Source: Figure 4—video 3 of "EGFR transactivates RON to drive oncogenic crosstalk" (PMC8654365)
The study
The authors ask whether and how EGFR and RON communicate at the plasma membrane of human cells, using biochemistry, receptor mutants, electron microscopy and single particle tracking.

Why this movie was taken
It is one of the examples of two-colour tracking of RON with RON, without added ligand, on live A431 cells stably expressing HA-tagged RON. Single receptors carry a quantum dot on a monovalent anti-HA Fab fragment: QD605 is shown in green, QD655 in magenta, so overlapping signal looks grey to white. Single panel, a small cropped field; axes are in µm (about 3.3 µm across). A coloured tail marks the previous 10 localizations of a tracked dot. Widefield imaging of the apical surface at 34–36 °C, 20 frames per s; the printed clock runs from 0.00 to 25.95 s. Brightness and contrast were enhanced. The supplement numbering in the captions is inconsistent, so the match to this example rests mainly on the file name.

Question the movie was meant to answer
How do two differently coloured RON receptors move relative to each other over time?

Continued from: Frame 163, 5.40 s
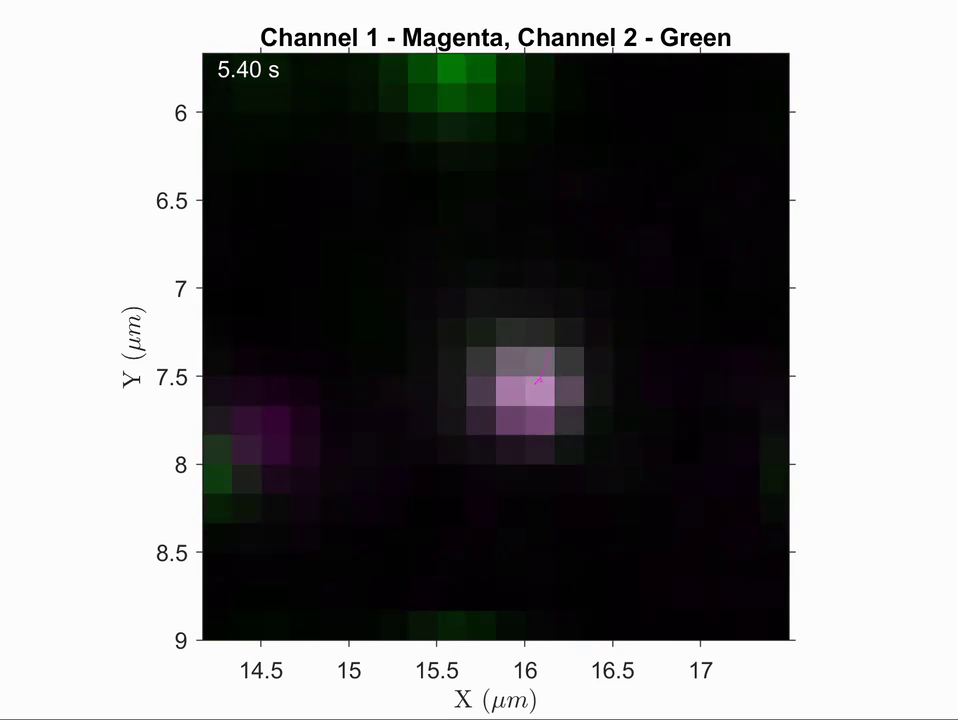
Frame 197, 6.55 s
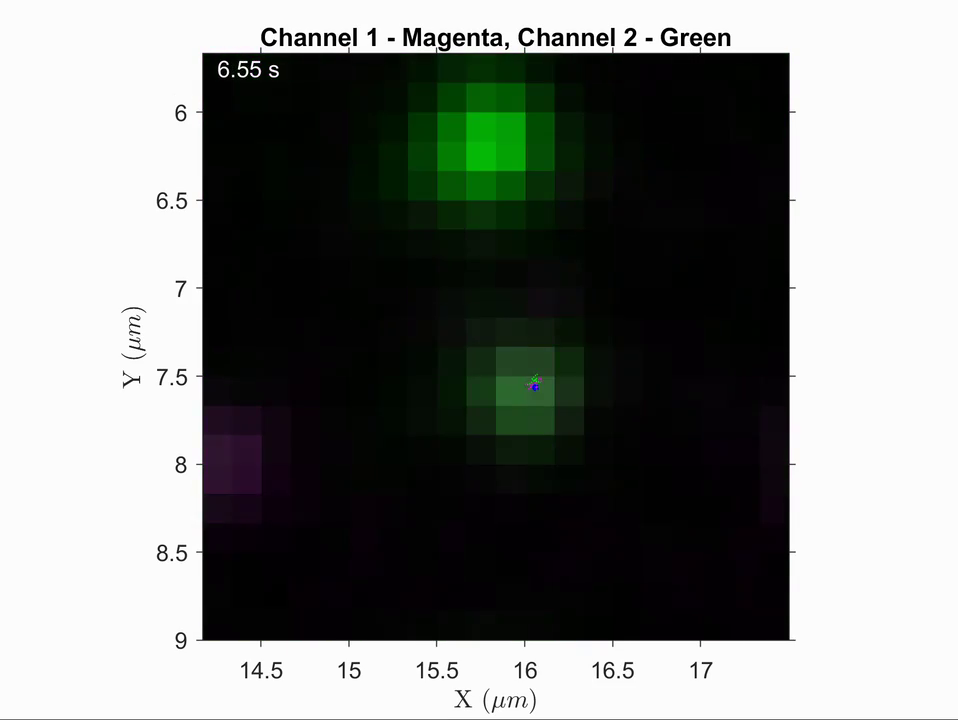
The central RON pair remains associated and tightly confined for another 1.15 s, extending the period in which both receptors occupy the site they reached together. They stay within about 0.1 µm, their centres no more than about 0.05 µm apart, and their small frame-to-frame movements still match, as expected of a complex or a tiny domain moving as one body. QD655-RON weakens around 5.60 and 6.00 s but recovers at the same place, as expected for dot fluctuation. By 6.55 s QD655 is faint again and QD605 has begun to fluctuate too. Until about 5.6 s the drawn tail followed QD655-RON only; once QD605-RON also has a track, extra marks appear from 5.80 s. They probably show the interaction state inferred by the tracking analysis, so they are not independent evidence of binding, and their earlier absence does not mean the receptors were apart.

The upper QD605-RON re-enters, curves sideways and comes about 0.4 µm closer, remaining roughly 1.4 µm from the pair. Ordinary diffusion suffices to explain this.

At the left, QD655-RON moves back and forth by about 0.3 µm. It overlaps QD605 signal for a few frames around 6.25–6.45 s, having been about 0.5 µm away at 6.15 s. Repeated encounters keep a shared confinement zone or transient contacts possible, but receptors clipped by the field edge cannot settle it.

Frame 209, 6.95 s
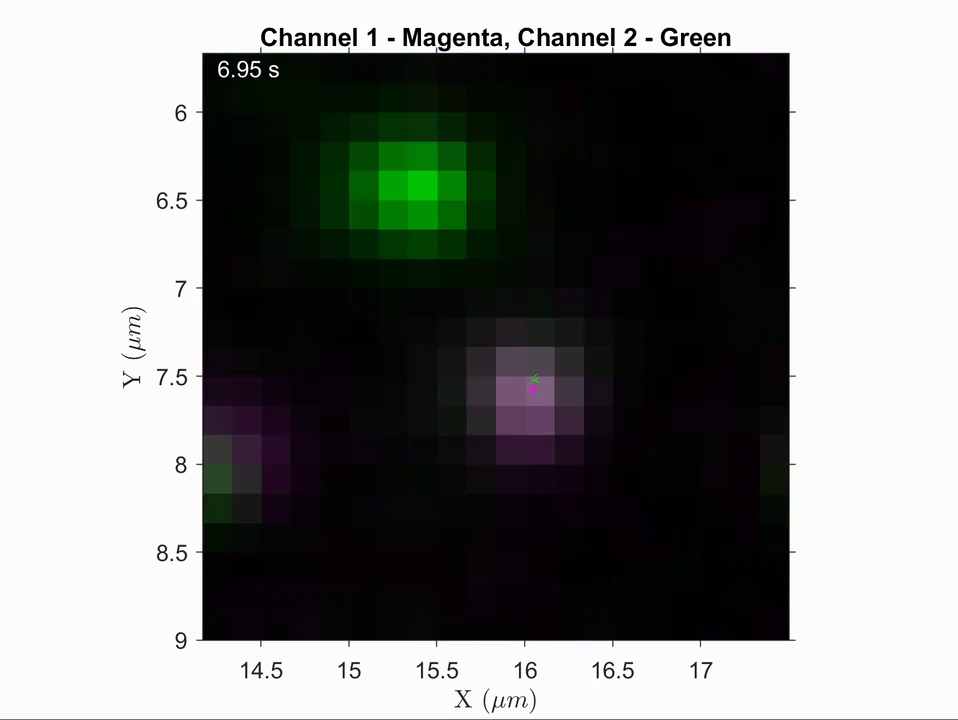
The central RON pair remains associated at the same site for another 0.4 s, most simply as a ligand-independent complex that is locally restrained. The joint signal shifts by less than about 0.1 µm. QD605 nearly vanishes at 6.75 s while QD655-RON stays bright, then returns at the same place by 6.80 s. A receptor leaving and being replaced so quickly is unlikely, so the dot probably blinked. The extra tail marks are gone by 6.95 s although the labels still overlap, so their loss should not be read as dissociation. Without a shared step, confinement in a tiny common domain remains possible.

The upper QD605-RON lingers within about 0.2 µm, then moves roughly 0.35 µm between 6.85 and 6.95 s, consistent with brief hindrance followed by freer diffusion.

At the left, QD605-RON reappears by 6.75 s, partly overlapping QD655-RON. Their offset varies and the field edge cuts off QD605-RON, so this could be either transient contact or mere proximity.

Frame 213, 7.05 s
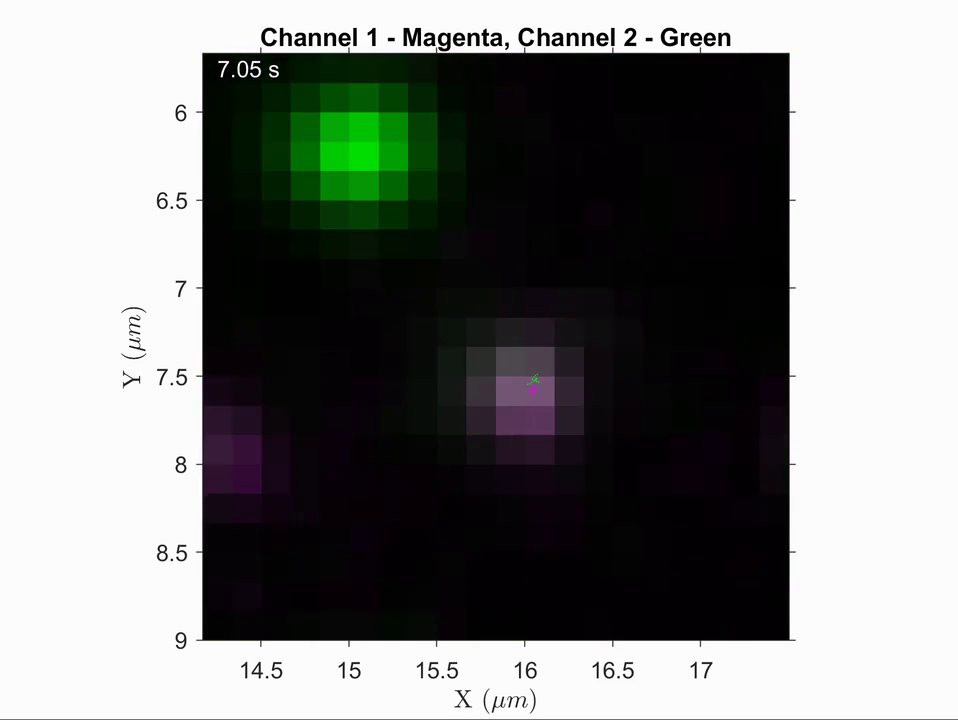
The central RON pair stays associated and restrained while the unpaired receptor above it diffuses away. Both labels remain within about 0.1 µm of the site they reached together. They overlap almost fully at 7.00 s, and the slight QD655 offset is back at 7.05 s, so it comes and goes from one frame to the next, as localization noise or label flexibility would. With no shared step, this interval adds persistence but does not separate a bound complex from a tiny common domain.

The upper QD605-RON moves about 0.1 µm and then about 0.3 µm in successive 0.05 s intervals, ending nearly 1.7 µm from the pair. Such uneven steps are expected of random diffusion and need no directed transport.

At the left, QD655-RON shifts about 0.2 µm away from the field edge and back, while QD605 signal fades and is lost. QD605-RON may have left the field or its dot gone dark, so the earlier overlap cannot be counted as lasting contact.

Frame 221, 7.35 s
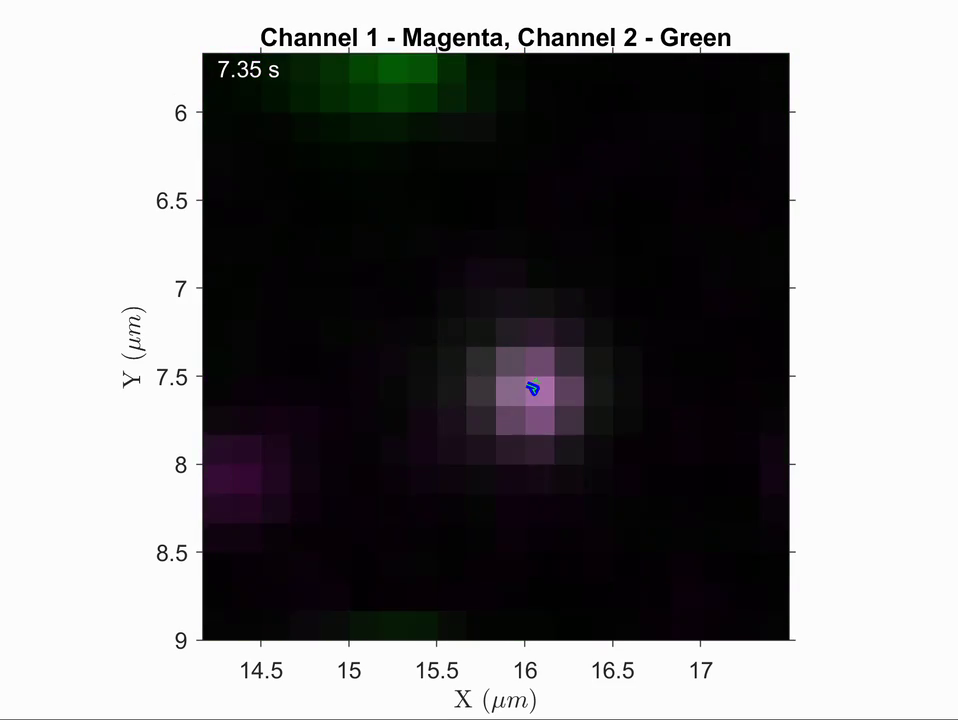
The central RON pair stays associated, its two receptors lying close together throughout, as expected if they never came apart. The small offset of about 0.05 µm at 7.05 s is down to 0.01–0.03 µm from 7.15 s, a change too small to separate from localization error. At 7.35 s QD655-RON is brighter and both labels still lie within about 0.1 µm of the same site. The extra tail marks return at 7.15 s. Since the labels overlapped while the marks were gone, their return reflects the tracking analysis and need not mean a new binding event. There is again no large shared step, so a tiny common domain remains as possible as a direct complex.

The upper QD605-RON shifts only about 0.1 µm net by 7.20 s, then at least 0.4 µm by 7.35 s, partly leaving the field. The membrane therefore still allows fast diffusion away from the pair.

At the left, QD655-RON stays near the same site, fading almost completely at 7.20 s and returning. QD605 signal there is at most a trace, too weak to test their association.

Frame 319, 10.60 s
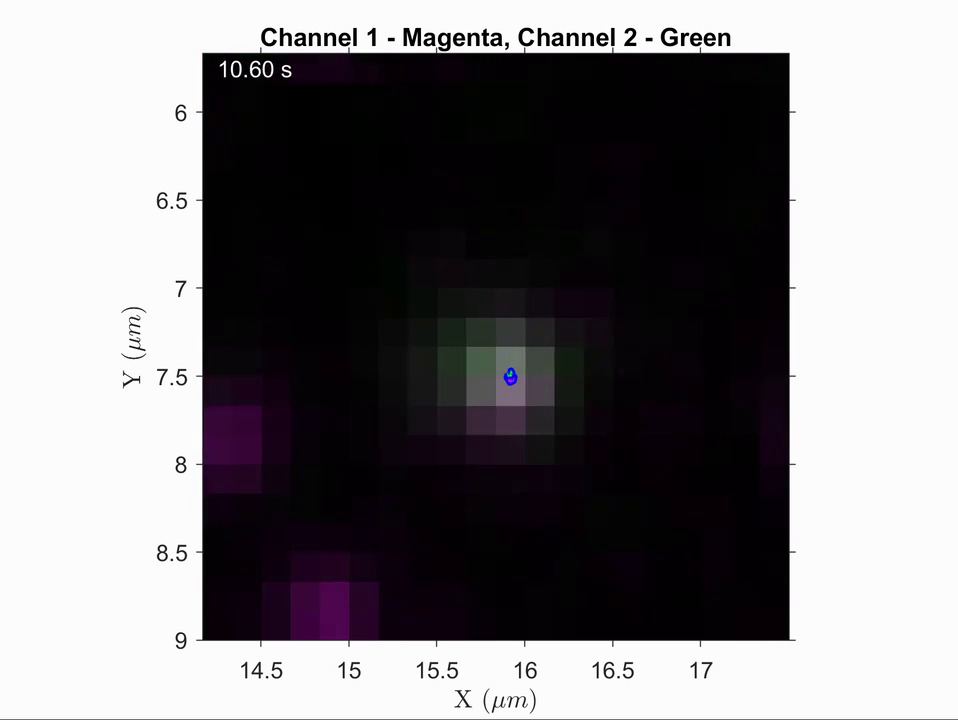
The central RON pair keeps its association while its confined position shifts slowly, as expected if a complex, or a tiny domain holding both receptors, is restrained but not rigidly anchored. QD655 drops to about half its brightness around 8.40 s but stays visible. Between 8.65 and 8.80 s both labels move about 0.1 µm together, then creep further to a net shift of about 0.15 µm by 9.85 s and stop, so both made the journey. Their centres remain within 0.06 µm throughout. Their frame-to-frame jitter is still correlated but smaller than before, so the shared mobility is declining. The extra tail marks stay on for the whole interval.

The upper QD605-RON moves at least 0.5 µm along the field edge between 7.85 and 8.25 s, then fades; it may have left the field or gone dark. A dimmer QD605-RON lingers at that corner. A new QD655-RON enters from the lower border by 9.85 s, about 1.7 µm from the pair. At the left, QD605 and QD655 signals briefly adjoin at 7.85 s, but QD655-RON is the clearer receptor later, so their association remains untested.

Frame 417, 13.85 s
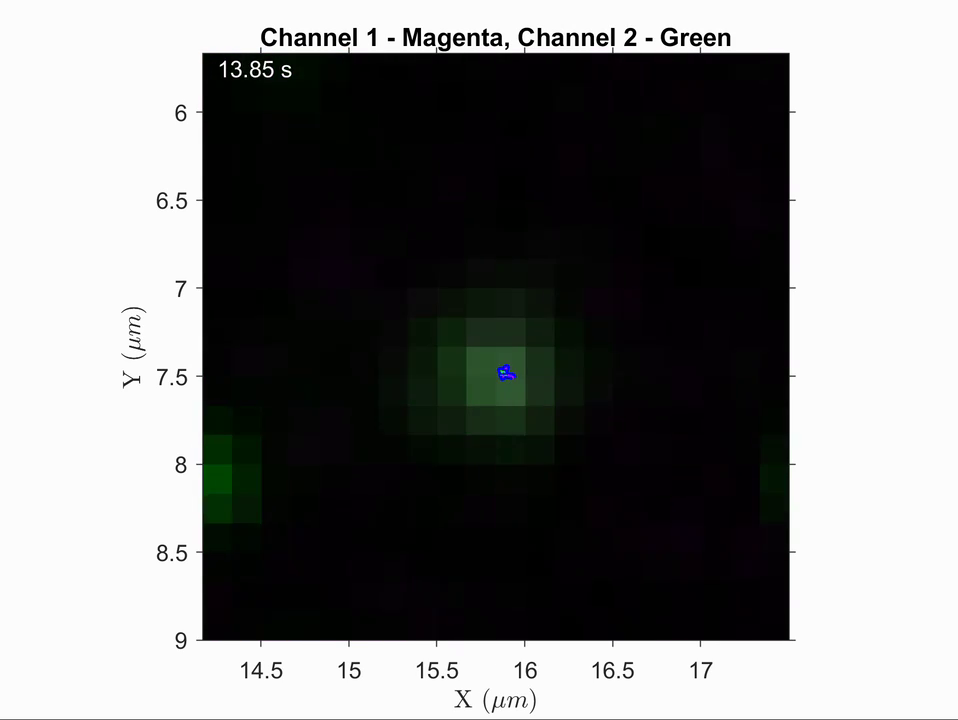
The central RON pair remains associated and almost stops moving, drifting only about 0.05 µm over 3.25 s. Its frame-to-frame shifts are now little larger than the localization error, so joint motion is hardly testable and persistence is the main evidence. The two labels take turns dimming. QD655 weakens mildly near 11.15 s and QD605 is essentially lost at 11.35 and 11.75 s, yet both overlap there from 12.25 to 13.35 s before QD655 weakens again. Blinking on receptors that never left explains this better than repeated exchange. Such persistence fits a long-lived, ligand-independent complex that has become strongly restrained, but a tiny common domain remains possible. The extra tail marks persist even when QD605 is dark, so they reflect an inferred state rather than measured closeness.

The lower QD655-RON wanders over about 0.3 µm and is still clear at 12.65 s, but is gone by 12.80 s, having left the field or gone dark. At the left, QD605-RON appears from about 12.2 s where QD655-RON had been. Their successive use of this area keeps a shared confinement zone possible, but they are barely visible together, so association remains untested.

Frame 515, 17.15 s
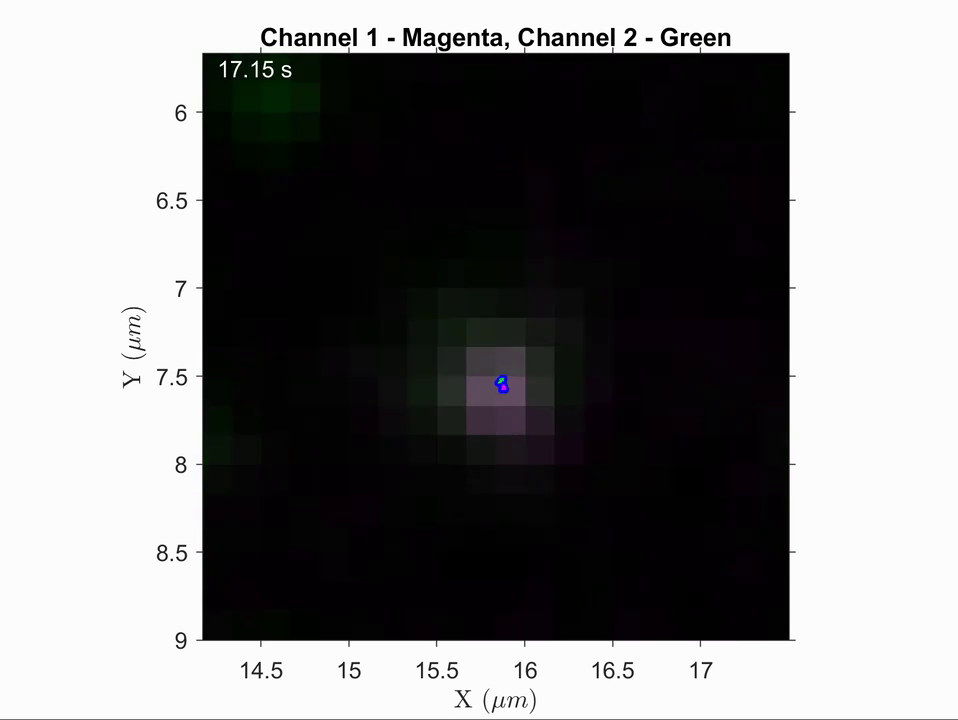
The central RON pair remains associated at essentially the same membrane site for another 3.3 s, consistent with a long-lived, locally restrained complex that forms without ligand. QD655 flickers rather than staying dark: it is lost around 14.15–14.25 s and for most of 15.15–16.00 s, with a clear return at 15.75 s, and is steadily visible again from about 16.05 s; both dots dim together near 14.75 s. Each time QD655-RON reappears within 0.1 µm of QD605-RON, which stayed put. Blinking on a receptor that remained beside its partner explains this better than repeated departure and rebinding, although joint position cannot be tested while the dot is dark. There is no shared step, and the remaining jitter is within localization error, so a tiny common domain remains possible.

At the left, QD605-RON also shifts only about 0.1–0.2 µm while visible, so local restraint is not unique to the pair. It is missing around 15.85–16.00 s, when faint QD655 signal appears nearby, and is back by 16.25 s; their association remains unresolved. A dim QD605-RON is visible again about 2 µm from the pair, in the corner where such signal has come and gone before.

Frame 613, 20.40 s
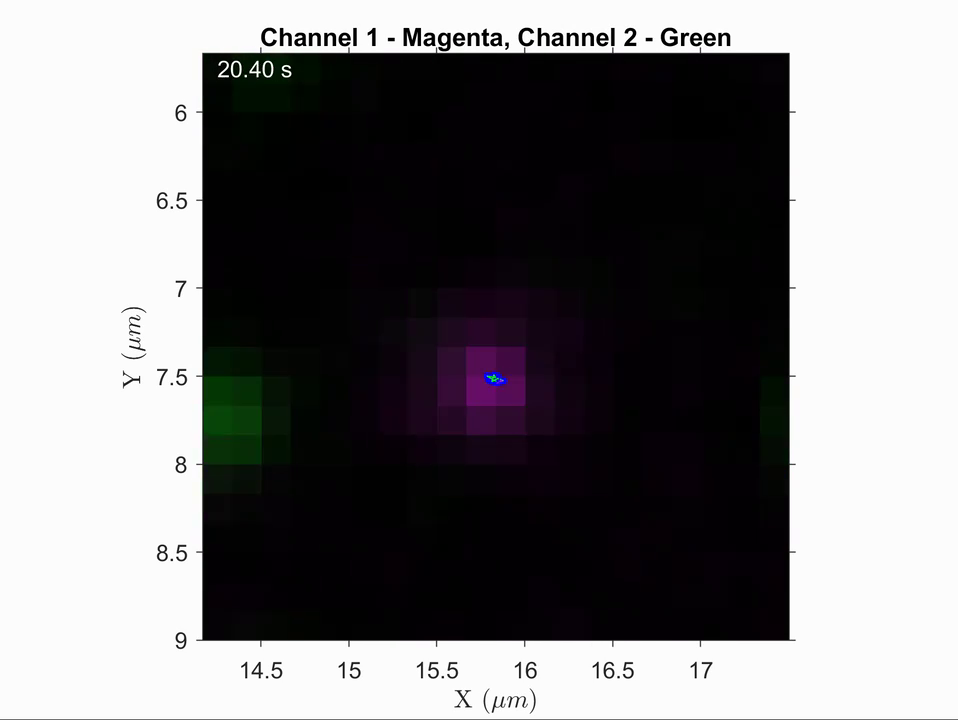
The central RON pair remains associated and restrained, adding 3.25 s to the case for a long-lived, ligand-independent complex. QD605 drops out for about 0.1 s near 17.60 s and returns in place. Both labels are visible together at 18.80 and 19.85 s, and their joint position drifts by less than 0.1 µm in total, within the jitter. QD655 dims around 18.80 s and recovers in place. By 20.40 s QD605 is almost gone, with no sign of a QD605-RON moving away, so its dot has probably gone dark. At that moment only QD655-RON's confinement is directly visible. There is no shared step, so a tiny common domain is still possible.

At the left, QD605-RON stays within about 0.2–0.3 µm. QD655 signal nearby comes and goes: about 0.4 µm away at 17.65 s, partly overlapping around 18.80–18.85 s, back to 0.4–0.5 µm by 19.20 s, and faint again near 20.15 s. If this is one receptor, it approaches and parts within a few tenths of a second, consistent with a brief encounter rather than stable pairing. The distant QD605-RON comes and goes near the field edge, through exit or blinking.

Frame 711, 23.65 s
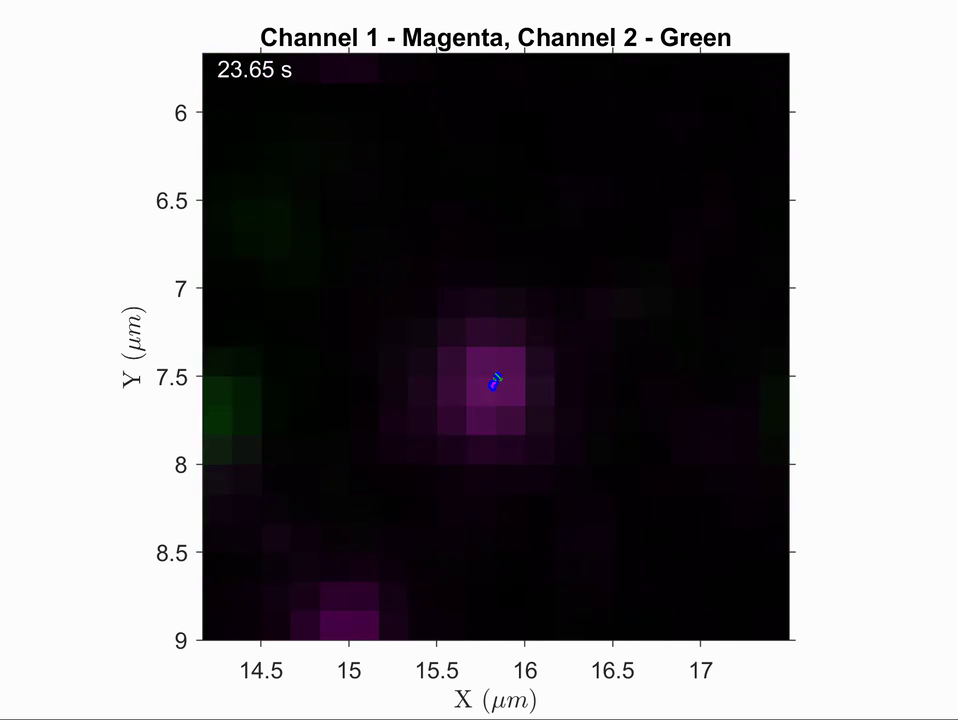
The central RON pair remains associated and locally restrained, and QD605 signal returns to the same spot, showing that the partner had most likely not left. QD605 recovers by 20.95 s, and both labels overlap from about 21.20 to 23.45 s within 0.1 µm of the old site. QD605 is almost gone again from 23.60 s while QD655-RON stays put, so the dot has probably blinked once more. Recovery in place supports a long-lived, ligand-independent complex, but with no shared step a tiny common domain still fits.

Other RON receptors remain mobile. A QD605-RON above and to the left moves about 0.4 µm inward, mostly between 22.00 and 22.25 s, then stays near its new site while fading. A QD655-RON enters about 1.4 µm below the pair at 22.80 s, then drifts roughly 0.2 µm toward the field edge.

At the left, QD655-RON goes from about 0.5 µm below QD605-RON to partial overlap at 21.45 s and back to about 0.5 µm by 22.00 s. It approaches again from 22.65 s and stays mostly within 0.2–0.4 µm, nearly overlapping at 23.45 s. Repeated approach to the same neighbour favours transient encounters in a shared neighbourhood over stable pairing.

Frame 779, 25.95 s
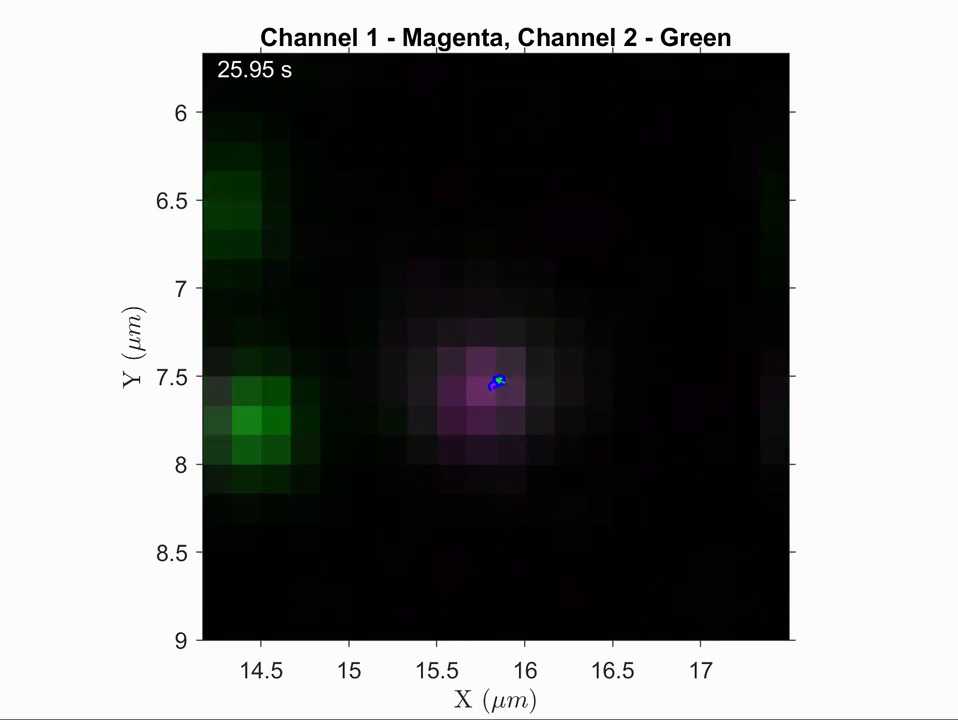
The central RON pair is still associated when the recording ends, so the two receptors have shared one small patch of membrane, with two modest joint steps, for nearly 26 s without added ligand. QD605 signal returns by 24.00 s, weakens again at 25.20 s and recovers by 25.60 s, always within about 0.1 µm of the same site, as expected for dot blinking on a receptor that stayed. QD655-RON ends slightly to one side, an offset within the range seen before. Persistence and the earlier shared steps favour a long-lived complex, probably restrained by cytoskeleton or unlabelled partners. Direct contact is not resolved, and a tiny common domain moving as a unit remains possible.

Neighbouring receptors are less constant. The left QD605-RON disappears briefly, then moves about 0.2 µm inward, with only weak QD655 signal beside it at the end, so stable pairing is unsupported. The lower QD655-RON is lost by 24.40 s, and an upper QD605-RON reappears and shifts about 0.2 µm toward the field edge.

